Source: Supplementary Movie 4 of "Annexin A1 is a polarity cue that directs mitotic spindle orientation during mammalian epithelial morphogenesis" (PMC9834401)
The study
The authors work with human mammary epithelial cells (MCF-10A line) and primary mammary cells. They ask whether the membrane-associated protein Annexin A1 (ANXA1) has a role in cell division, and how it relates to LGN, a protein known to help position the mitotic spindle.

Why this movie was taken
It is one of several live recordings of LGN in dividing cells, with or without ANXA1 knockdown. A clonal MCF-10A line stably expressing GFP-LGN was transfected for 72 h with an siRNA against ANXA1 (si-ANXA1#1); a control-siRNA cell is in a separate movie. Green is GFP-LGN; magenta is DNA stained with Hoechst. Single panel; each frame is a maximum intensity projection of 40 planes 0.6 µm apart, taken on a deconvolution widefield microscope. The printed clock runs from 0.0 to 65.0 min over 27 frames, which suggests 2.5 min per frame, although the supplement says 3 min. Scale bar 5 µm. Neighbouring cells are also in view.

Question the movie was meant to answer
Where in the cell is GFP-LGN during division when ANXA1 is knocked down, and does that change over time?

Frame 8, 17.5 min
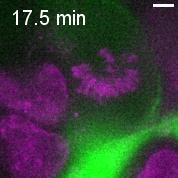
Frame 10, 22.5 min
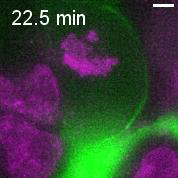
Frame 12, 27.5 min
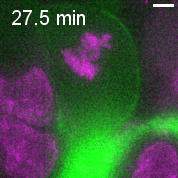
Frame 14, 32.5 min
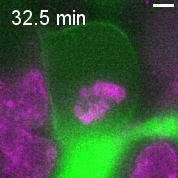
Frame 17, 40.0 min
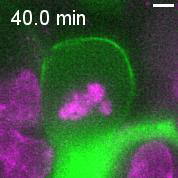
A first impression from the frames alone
Cortical LGN relocates as the chromosomes travel, fading beside them and building at the far end they left. Seen: the first LGN arc is on the flank near the bright neighbour while the chromosomes lie toward the far end (17.5-22.5 min). That stretch fades by 27.5 min. Between 27.5 and 32.5 min the chromosomes sweep about 11 µm toward the neighbour and the adjacent flank loses LGN. A cap then rises on the far cortex (32.5-42.5 min) and the chromosomes move part of the way back. Established: in HeLa cells a chromatin-linked Ran signal removes LGN from nearby cortex, and LGN-dynein pulls on astral microtubules. Inference: the two could form a slow relay, with chromosomes clearing LGN locally and being drawn toward the LGN that builds far away, so that a cell lacking ANXA1 swings instead of locking. The first arc began to fade before the chromosomes arrived, so chromatin clearing cannot be the whole story.

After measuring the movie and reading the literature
Cortical LGN builds opposite the wandering chromosomes
In this one dividing cell the spindle-positioning protein LGN fades from one stretch of the cell edge and builds up at the end the chromosomes have just left; a milder form appears in the one control cell filmed, and a feedback loop that would produce it was published in 2020.

The causal tests this idea needs (spindle poles, dynein, Ran or LGN perturbed) cannot be run on these movies, and the LGN-opposes-chromosomes pattern repeats in only 1 of 3 other GFP-LGN movies, the control. What follows is therefore a description of one cell and a judgement of likelihood.

LGN anchors the dynein motors that pull on the spindle. In this ANXA1-knockdown cell, a lower-right arc of cortical GFP-LGN peaks at frame 9 and decays about fivefold by frames 14-16. Between frames 12 and 14 the chromosomes travel 11 µm towards the bright neighbour; a strong cap then grows on the opposite cortex by frame 18. Neighbouring nuclei barely shift, cortical pixels are unsaturated where checked, and background steps are additive and subtracted.

The relay is only partly upheld. Chromosomes start near mid-cell and first move away from the brightest arc. The arc halves with chromatin still 11 µm off, and only its last decline coincides with chromatin arriving. A second patch persists with DNA 5-7 µm away. By frames 19-21 LGN is brightest beside the plate. LGN bias opposes chromosome position (r = -0.66), but 4 of 13 circular shifts do as well, and bias does not predict the next step. Much of the perimeter is hidden or off frame early on.

In the one si-Control cell the plate shifts by up to 4 µm and LGN share follows its offset (r = 0.79, seven frames; 4 of 6 intervals in the predicted direction). This weakens any claim that the behaviour needs ANXA1 loss. In knockdown Movie 3 LGN changes side with the plate nearly centred (r = 0.51, p = 0.24), and Movie 2 could not be measured.

The source paper states that LGN is more abundant on cortex distant from off-centre chromosomes and shows it in fixed cells, Fig. 1f. Fig. 2a skips from 9 to 48 min. Fig. 4l-n plots wider plate travel after knockdown at unchanged velocity, without LGN. Dimitracopoulos et al. 2020 showed the loop with GFP-LGN in flat HeLa cells: loss near DNA, recovery far away, travel dependent on LGN and microtubules, clearing dependent on Ran.

The likeliest reading, at about even odds, is that known feedback acting in a rounding cell, with retraction helping to build the cap. Whether ANXA1 loss enlarges the excursion or later abolishes clearing needs many control and knockdown cells with poles labelled.

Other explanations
1. Rounding and retraction as the main cause of the cap (about 25%; may act with feedback). For: top edge retracts about 13 µm and total cortical signal rises about fivefold over frames 14-18; Movie 2 shows LGN on a retracting edge (by eye). Against: uneven rise, 6 at low right against 40 at upper right in frame 16, and the edge keeps retracting after the cap stops rising.

2. General metaphase recruitment, or LGN drifting round the cortex independently of chromosomes (about 20%). For: total LGN climbs to frame 19; the pattern ends unrelated to distance from DNA; Movie 3 LGN relocates with a nearly centred plate; the series is statistically weak. Against: the control cell's LGN share follows the plate (r = 0.79).

3. Spindle-pole Plk1 or tilt in z. For: poles are unlabelled, frame 22 shows the plate facing the viewer, the early fade has no nearby chromatin, and Fig. 4f-h reports z rotation in knockdown cells. Not testable here; could contribute to any of the above.

4. Imaging artefact: drift, bleaching, saturation, display scaling (under 5%). Against: checks.

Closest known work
Nearest opened: PMC7521479 (Dimitracopoulos 2020). Same: live GFP-LGN lost near DNA, re-accumulating far away, large spindle travel and back-and-forth motion; model extends to moving bipolar spindles and to rounding. Differs: HeLa, mostly monopolar and held flat, no ANXA1, not an epithelial sheet. What is left as new: only a live example in MCF-10A cells, 1 knockdown and a milder 1 control.
PMC5681225 (HMMR, opened): dynein sits at the far polar cortex when a spindle is off-centre and corrects it. Differs: HeLa, dynein/NuMA.
PMC6240335 (opened): Plk1 inactivation enriches cortical dynein/NuMA/LGN; no spatial relay.
PMC9834401 (source, opened): LGN on the cortex distant from off-centre chromosomes, fixed cells.
Kiyomitsu and Cheeseman 2012 (PMC3290711 as listed; not opened): Ran exclusion of LGN and spindle centring, as cited by the source and PMC5681225.
PMC10729819 (mammary epithelial density and mitosis; seen only in search; not opened).

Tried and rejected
Drift as the cause of chromosome travel: rejected. Display steps, bleaching, saturation: rejected as cause. Lag analysis: strongest at lag 2 but 4 of 13 circular shifts match lag 0, so not evidence. LGN bias predicting the next move: not found, r = -0.12. Automated contours in Movies 2-3: failed or erratic, discarded. Two-sided crescent measure, which worked on the control, repeated on the knockdowns: Movie 2 failed (clock text on one side, trace off the cell at frame 12; its r = -0.78 is not meaningful); Movie 3 gave r = 0.51, p = 0.24. My first draft called the control decisive and said LGN strengthens on the far side each time; withdrawn, it is 4 of 6 intervals in one cell. Kiyomitsu and Cheeseman 2012 could not be opened under the id tried.

